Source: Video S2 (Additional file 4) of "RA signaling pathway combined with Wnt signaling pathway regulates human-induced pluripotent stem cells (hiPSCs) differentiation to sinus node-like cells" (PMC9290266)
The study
The authors differentiate human induced pluripotent stem cells into heart muscle cells with small molecules that switch Wnt signalling on (CHIR99021, days 0-2) and then off (IWR-1, days 3-5). They test how a second CHIR pulse, retinoic acid (RA), or both, given later, affect the formation of pacemaker-like (sinus node-like) cells. The four groups are CHIR = 0 (control), CHIR = 3, RA + CHIR = 0 and RA + CHIR = 3.

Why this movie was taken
It is one of four videos, one per group, of the cultures on day 20, the end of observation. This one is the CHIR = 3 group: 3 µmol/L CHIR on days 5-7, no RA. The cells are probably the urothelium-derived line U1; the caption does not say. The picture is a single unstained transmitted-light view with no fluorescent marker, apparently filmed by a hand-held camera through an eyepiece (round field, black surround). By the last frame the camera shows the Leica microscope itself. No clock or scale bar is seen; frame interval and magnification are not given.

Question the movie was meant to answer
Do the cells in this culture contract on day 20, and if so where and how often?

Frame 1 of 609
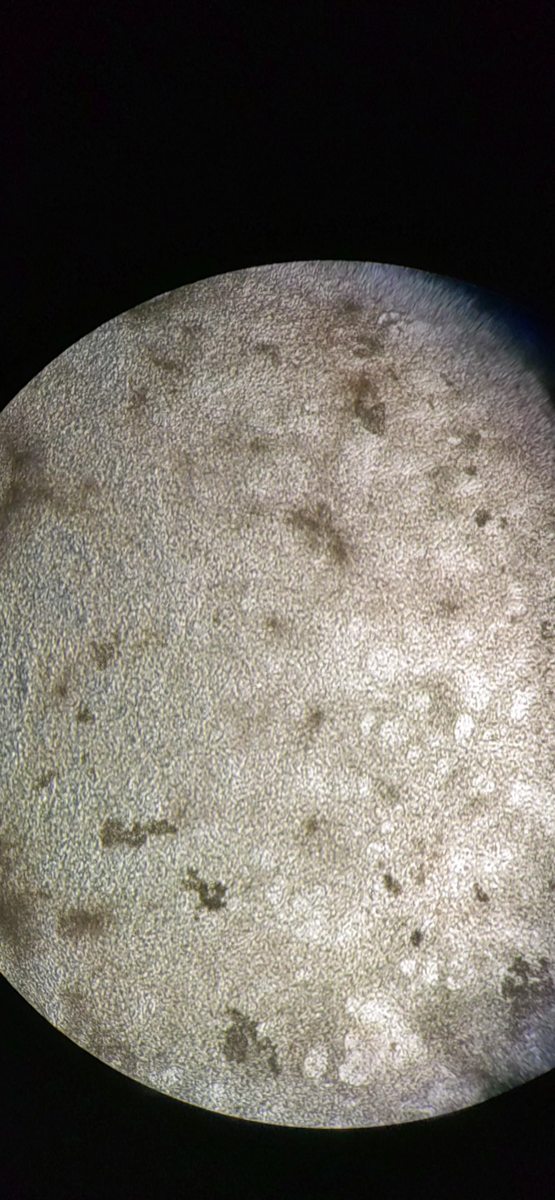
This culture is a dense, nearly continuous sheet of cells derived from human iPS cells. A Wnt pulse pushed them toward mesoderm, and Wnt inhibition then directed that mesoderm toward heart muscle. In this group CHIR reactivated Wnt on days 5-7, while the cells were probably still cardiac progenitors; in other work, Wnt at about this stage can favour pacemaker-like fates over working muscle.

Cardiomyocytes that mature in such cultures fire spontaneously. HCN current and rhythmic calcium release from internal stores bring the membrane to threshold, calcium enters, and the sarcomeres shorten. Gap junctions pass the impulse on, so coupled cells twitch together and tug passive neighbours. The test at day 20 is whether any patch shortens and relaxes repeatedly relative to the cells around it; hand-held camera motion would instead shift the whole field.

At this moment the sheet looks confluent and fine-grained, with individual borders hard to trace. Dark, irregular clumps are scattered over it, probably piled-up cells or dead cells and debris, and pale rounded areas on one side may be thinner sheet or fluid-filled spaces. Neither feature identifies cardiomyocytes, let alone pacemaker cells, without a marker, and a single frame cannot show whether anything is beating.

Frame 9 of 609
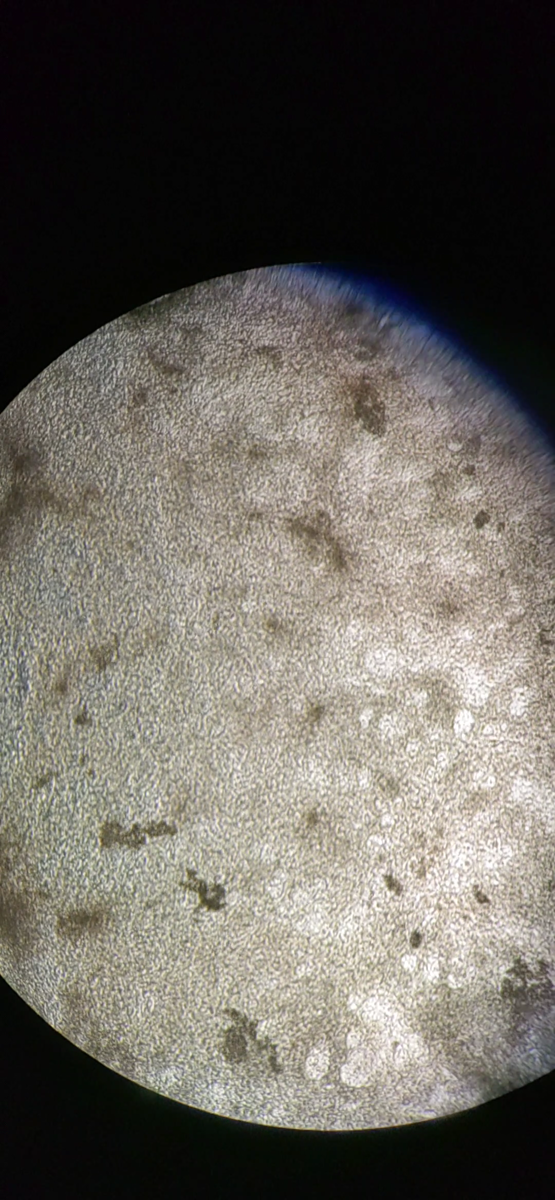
The sheet is already moving, and different parts move in opposite directions. Spots embedded in mid-sheet slide back toward the upper sheet, while the oblong clump in the upper-middle sheet slides toward the lower culture, so the distance between them shrinks by about 5%. The two small dark clumps in the lower culture hardly change spacing. A hand-held camera would carry every landmark the same way, so this is tissue; the shadow growing over one edge is optical.

The tissue between those landmarks is therefore shortening. One reading is that cardiomyocytes in the upper-middle sheet have begun to contract, with calcium entry and release engaging their sarcomeres, while mid-sheet is still recoiling from an earlier pull. Another is that mid-sheet is passive and is dragged by its neighbours. The first images repeat, so the start of the movement cannot be timed.

One such movement does not establish beating. That needs the same landmarks to part and close again, which these few frames cannot show.

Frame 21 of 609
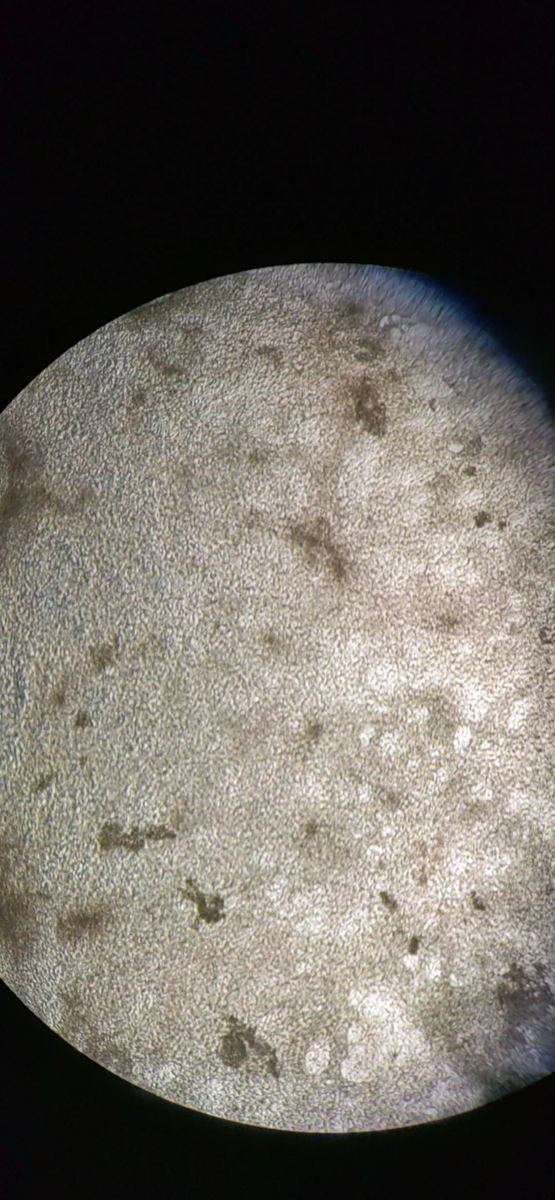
The lower culture now contracts too, following the movement already seen higher up. The two small clumps draw together by about a fifth of their spacing and are closest at about frame 19. The oblong clump in the upper-middle sheet reaches its furthest point at the same time. The mid-sheet clump nearest the pair first continues toward the upper sheet, turns near frame 13 and is still moving down at frame 21. The pale bodies at the lower margin move the opposite way, toward the pair, and the compact clump of the left flank is carried down beside an almost still bar-shaped clump. The far upper sheet barely changes in these frames. Opposed movements like these cannot come from moving the camera.

Coupled cardiomyocytes are probably shortening after an action potential: calcium entry triggers release from internal stores, and myosin pulls on actin. Attached cells, active or passive, are carried along. The staggered turning points mean that the sheet does not shorten everywhere at once. Relaxation of the pair has not yet clearly followed, so rhythm and rate remain unknown, and contraction alone does not identify pacemaker-like cells.

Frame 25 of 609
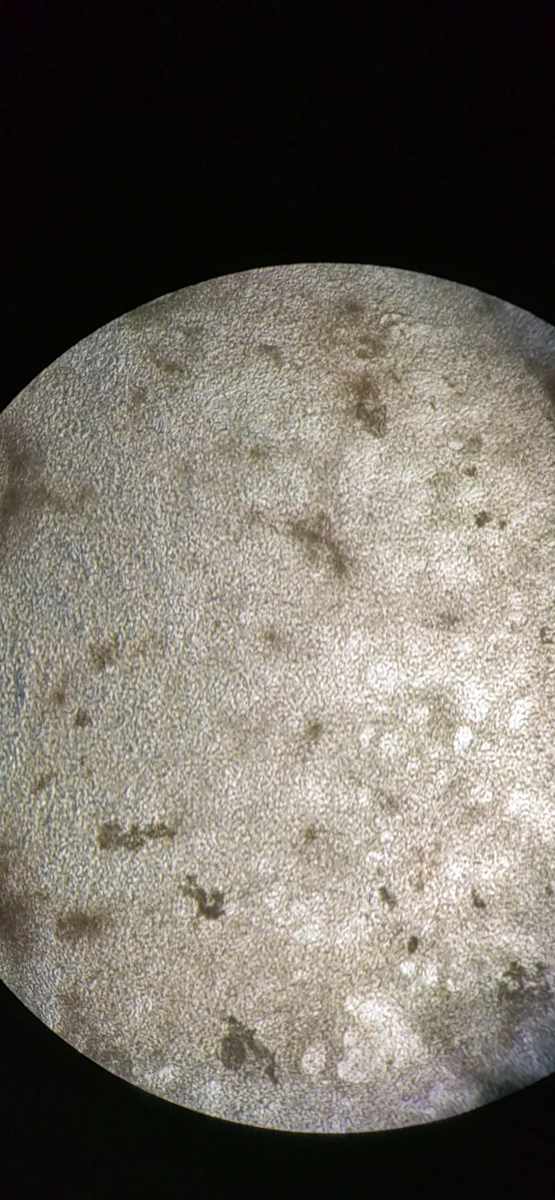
The sheet begins to relax in its upper half and at the paired clumps while mid-sheet is still being pulled. The two small clumps part slightly, and the oblong clump, the compact left-flank clump and the far upper sheet all shift back toward their earlier places; the pale bodies at the lower margin edge outward. The mid-sheet clump nearest the pair moves the other way, still toward the lower culture, and the pale rounded cells or spaces have only just stopped. The far upper sheet is therefore not a passive border, although its movement is small.

In beating cardiomyocytes generally, SERCA pumps calcium back into internal stores and the sodium-calcium exchanger expels some. Calcium leaves troponin, myosin cross-bridges stop cycling, and stretched matrix and neighbouring cells pull the tissue back. Here that recoil starts higher in the sheet than it finishes, which fits either later activation of mid-sheet or slow towing through soft tissue. A partial reversal fits a twitch better than a lasting shift, but only a full return and a second pull would establish rhythmic beating.

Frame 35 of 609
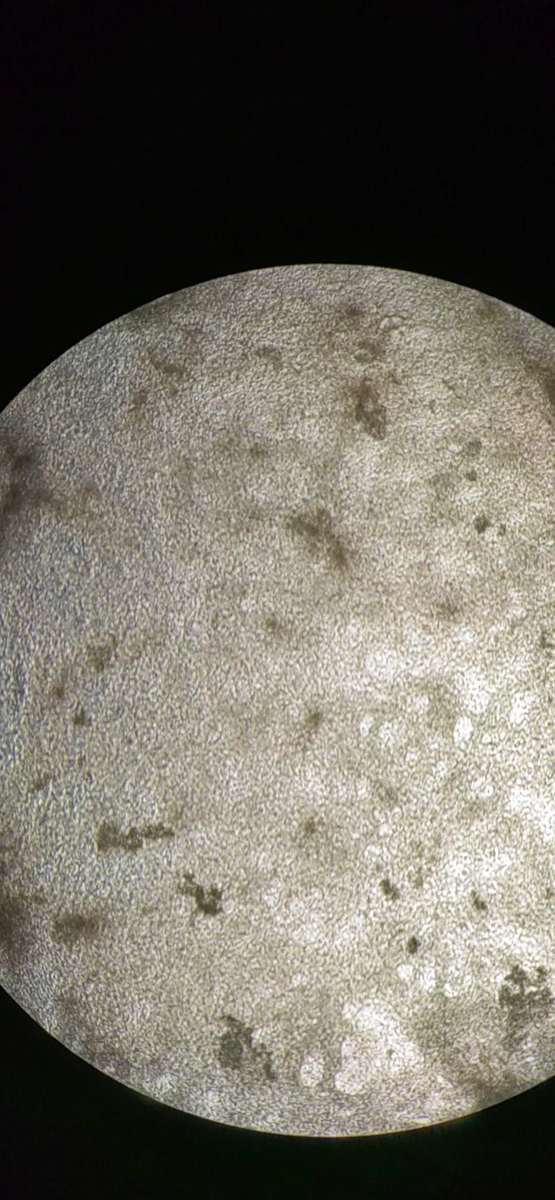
The contracted tissue now clearly relaxes and lengthens. The pale rounded cells or spaces and the mid-sheet clump, which were last to be pulled, move back toward the upper sheet. The oblong clump in the upper-middle sheet has already finished its return by about frame 33. The two small clumps separate to their full resting distance by frame 35; the upper one makes most of that movement and is slowing, while the lower one moves only about a quarter as far. The pale bodies at the lower margin shift outward and have nearly stopped by frame 33. The retreating shadow may blur the edge but does not explain movements in opposite directions.

Calcium is probably being cleared and cross-bridges released, letting stretched matrix and neighbouring cells recoil. The order of recovery repeats the order of the pull, upper-middle sheet before mid-sheet, as if the same event reached each region in turn. The nearly still point near the lower clump need not be where the beat starts. The movie now supports one contraction and substantial relaxation, but rate and rhythm need a second contraction.

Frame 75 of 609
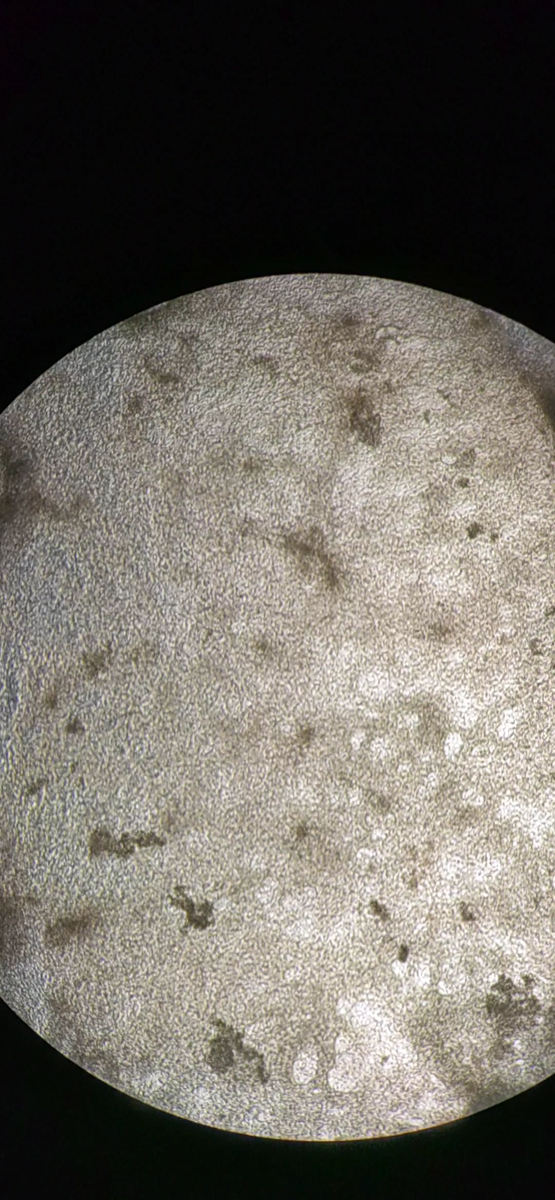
The sheet contracts repeatedly, which supplies the second contraction the last note asked for. The two small clumps are closest near frame 47, fully apart near 65 and close again at 75. The mid-sheet clump follows the same cycle but late, reaching its lowest point about seven frames after the pair has closed, so at frame 75 it has only started down. The pale bodies at the lower margin end displaced toward the pair. The whole field also drifts, but drift would not change these spacings.

With the contraction near frame 19, shortening recurs every 28 frames or so, a little over one beat per second if the video runs at 30 frames per second, which is not stated. This regularity fits cardiomyocytes whose membranes drift back to threshold after each twitch, probably through HCN current and calcium cycling. The repeated delay in mid-sheet suggests that the impulse, or the pull, takes time to cross the sheet rather than reaching all cells together. Ordinary immature cardiomyocytes also beat spontaneously, so rhythm alone does not identify pacemaker-like cells.

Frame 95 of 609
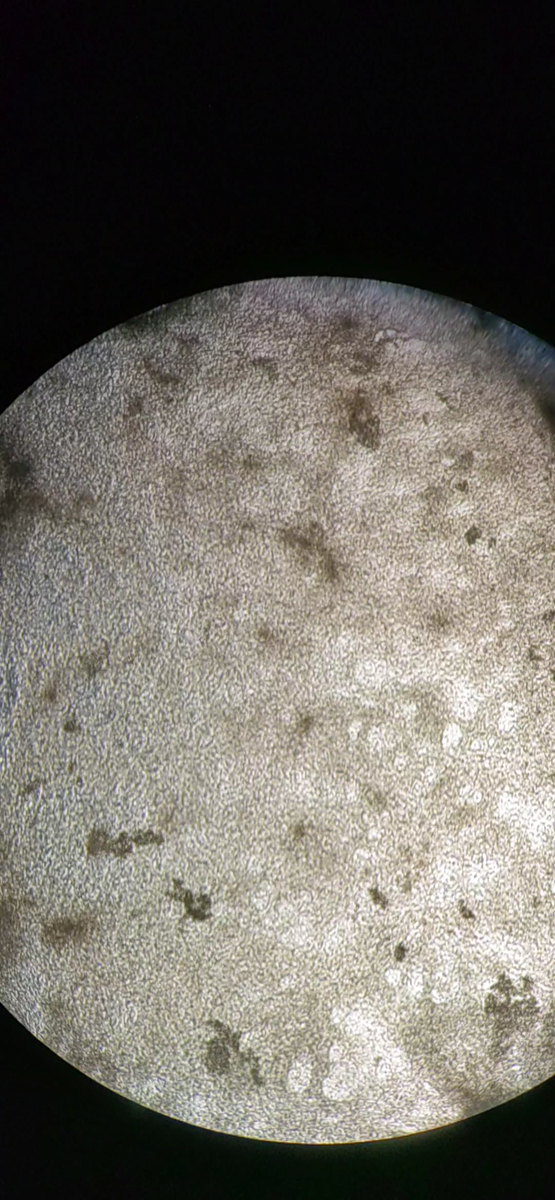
The beat seen at frame 75 relaxes region by region, with no moment when the whole sheet is still. The two small clumps begin to part by about frame 79 and are nearly at full spacing by 93. The mid-sheet clump is pulled down until about frame 83 and is still recoiling at 95. The oblong clump in the upper-middle sheet has returned by 89 and by 95 is already moving down again, so the next contraction has started there while the paired clumps are only just closing again.

The far upper sheet takes part as well: its spots move back and forth in the same rhythm, by a smaller distance. The sheet therefore behaves less like one twitching patch with passive surroundings than like tissue in which shortening passes from the upper sheet toward the lower margin. Late activation through poorly coupled cells could do this, and so could slow mechanical towing. In any one place, recoil fits calcium being cleared and cross-bridges letting go while the membrane depolarises toward threshold. The pair should next be closest near frame 104.

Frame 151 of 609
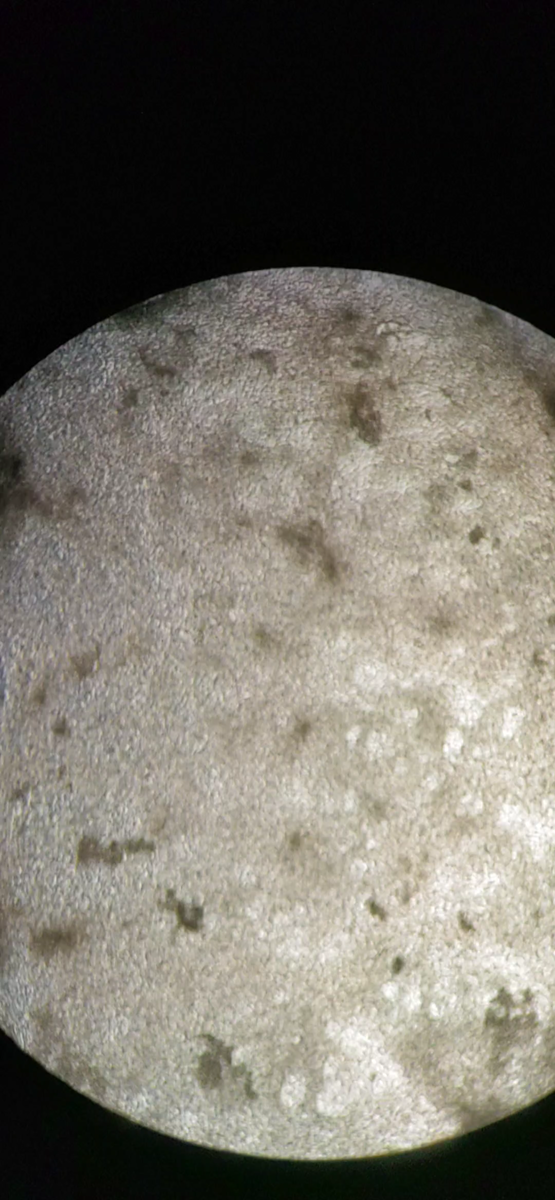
The sheet keeps its rhythm, completing two more beats. The two small clumps are closest near frames 104 and 132, part way open at 114 and 142, and near full spacing at 121 and 149. With the earlier beats, this makes five contractions about 28 frames apart. The mid-sheet clump is again lowest about seven frames after each closure, and the oblong upper-middle clump turns at about the same time as the pair, so the order across the sheet repeats from beat to beat.

The compact clump of the left flank moves away from the bar-shaped clump at both beats and returns, so that flank is part of the moving area, although its cells may only be towed. The image also enlarges by about 3% over this interval, an optical change; allowing for it, the paired clumps rest slightly closer together than before.

Such steady timing suggests one dominant pacemaker site whose slow depolarisation resets after each beat, with gap junctions probably carrying the impulse outward. The site probably lies nearer the upper sheet, where movement comes first, or outside the view. Whether its cells are sinus node-like cannot be read from movement.

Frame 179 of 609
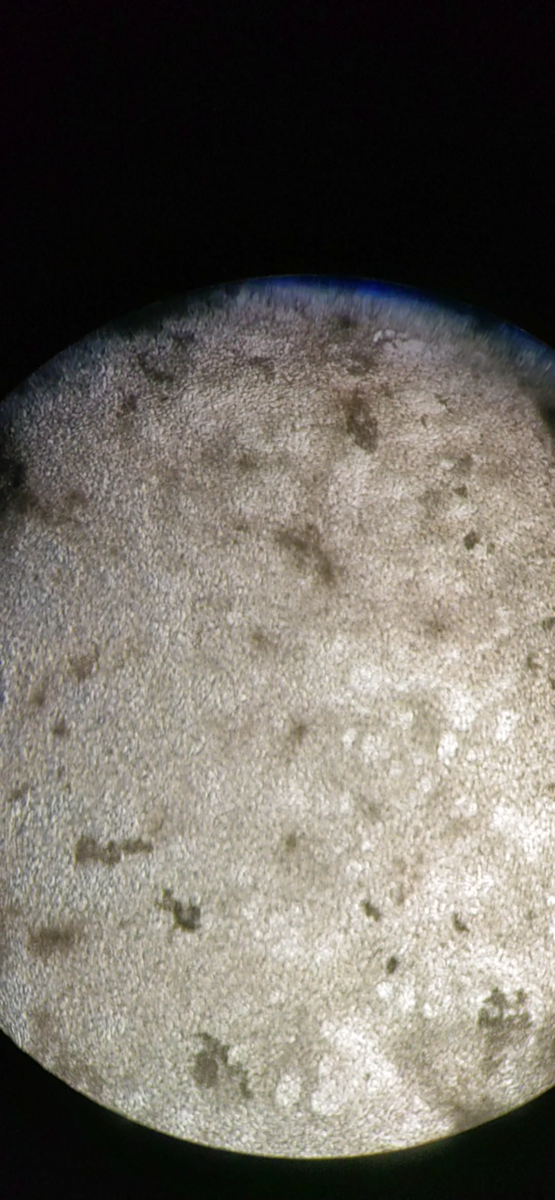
The sheet beats a sixth time. The upper of the two small clumps is drawn toward its neighbour, mostly between frames 153 and 159, and the pair is closest near 161, as the rhythm predicted. The pale rounded cells or spaces and the mid-sheet clump are pulled the same way but later, the clump reaching its lowest point only near 168. The pair is largely apart by about 173 and fully spaced at 179.

Closing takes about 11 frames and opening about 17. That asymmetry fits a quick release of stored calcium followed by slower pumping by SERCA and cross-bridge detachment, though calcium itself is not visible here. Spots further up the sheet also move with the beat, so the upper sheet is not passive; the fringe and the change of magnification along its edge are optical.

The cells around the pair are probably now depolarising toward threshold, and the pair should be closest again near frame 189. The fixed delay in mid-sheet repeats what each earlier beat showed, which makes chance movement an unlikely cause.

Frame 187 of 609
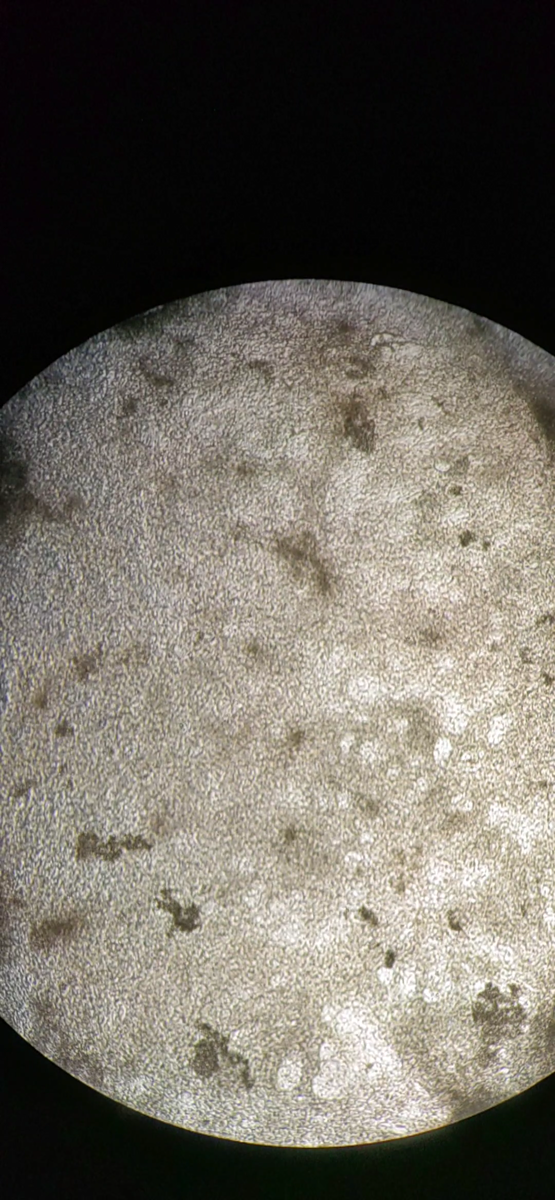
The seventh beat arrives on schedule, moving down the sheet. The oblong clump in the upper-middle sheet is already well into its pull by frame 183, while the mid-sheet clump nearest the pair does not turn until about then and has moved only a little by 187. The two small clumps are at rest spacing at 179, begin to close by 181, have done most of it by 185 and are almost as close as they get at 187. The pale bodies at the lower margin move toward the pair from the other side, and the compact left-flank clump again shifts away from the bar-shaped clump.

Around the pair, full spacing followed by a rapid pull fits membranes reaching threshold, then a steep calcium rise engaging cross-bridges. Cells along one level of the sheet seem to do this nearly together, while the next level down follows later, so coupling is not instantaneous. Relaxation has not yet been seen. The camera's focus and magnification change across these frames, but they would not move neighbouring landmarks at different times.

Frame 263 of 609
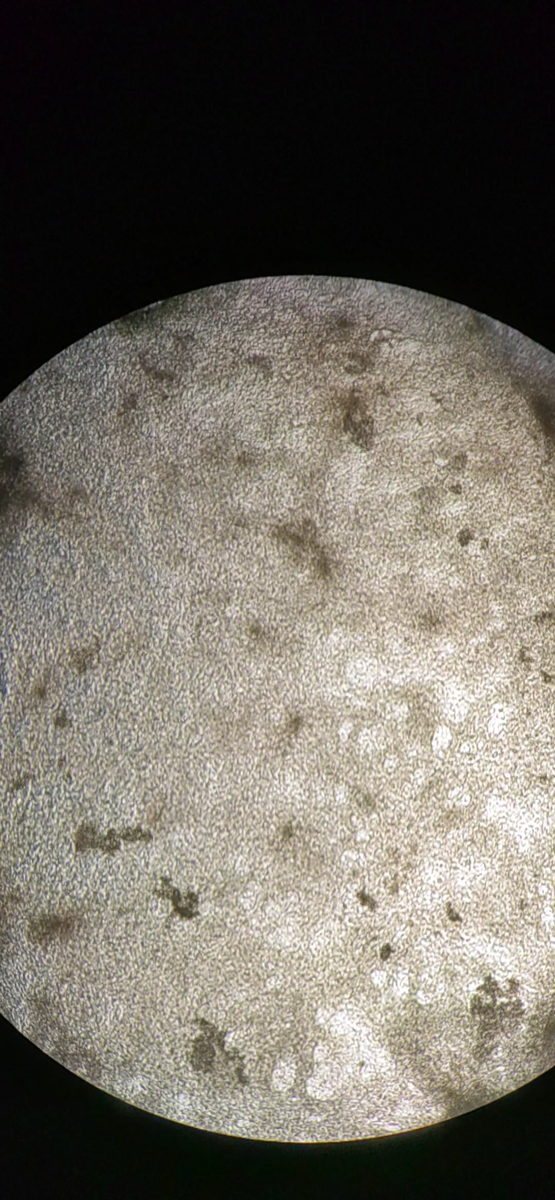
The sheet completes its seventh beat, then beats twice more and ends with the paired clumps fully apart. They are closest near frames 217 and 246, which makes nine beats at an interval of about 28.4 frames, and the next is due near 274.

Embedded spots return to the same distances from one another after every beat, so the tissue itself recoils elastically. The paired dark clumps do not: each time they separate, they stop slightly closer together than before, and the upper one is slowly turning. These are probably aggregates or dead cells lying loosely on the sheet, nudged a little further by each beat, rather than tissue that stays shortened.

Embedded tissue moves furthest in mid-sheet and the upper-middle sheet, about 2% of the field's width, and less toward the top and the lower margin. Local shortening is more even: neighbouring spots approach by some 6-11% at every level, including the upper sheet, only at different times. Passive towing from one contractile patch would fade with distance, so cells at most levels probably contract themselves. Steady timing suggests reliable pacemaking but does not identify sinus node-like cells.

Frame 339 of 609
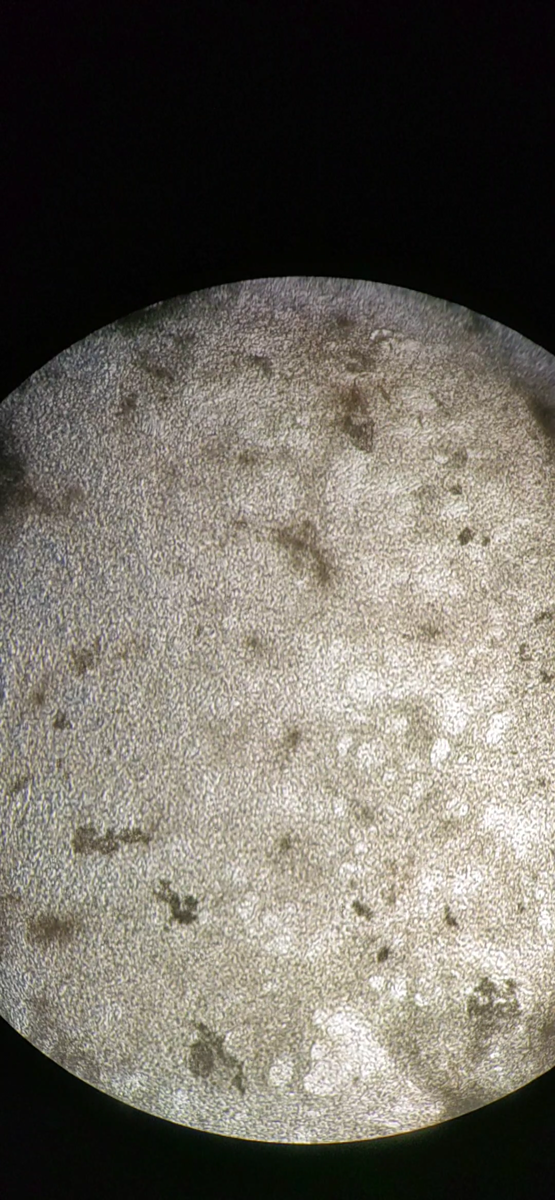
The sheet keeps beating on schedule. The two small clumps are closest near frames 274, 302 and 331, the expected 28.4 frames apart, so at frame 339, eight frames after the last closure, they are naturally only part way open. The mid-sheet clump and the pale rounded cells or spaces lie near their furthest point toward the lower margin, as they do about seven frames after each closure, while the oblong upper-middle clump is already well on its way back. Each region is thus caught in a different phase of the same beat.

No late beat or slowed relaxation is needed. Such even spacing fits one source that regains threshold at a fixed interval, probably through HCN current and calcium cycling, with a constant delay to each part of the sheet. A delay that stays the same from beat to beat suggests a fixed route of conduction or a fixed mechanical path, not several independent pacemakers drifting against one another.

The paired dark clumps continue to creep together and turn a little, which the embedded spots do not.

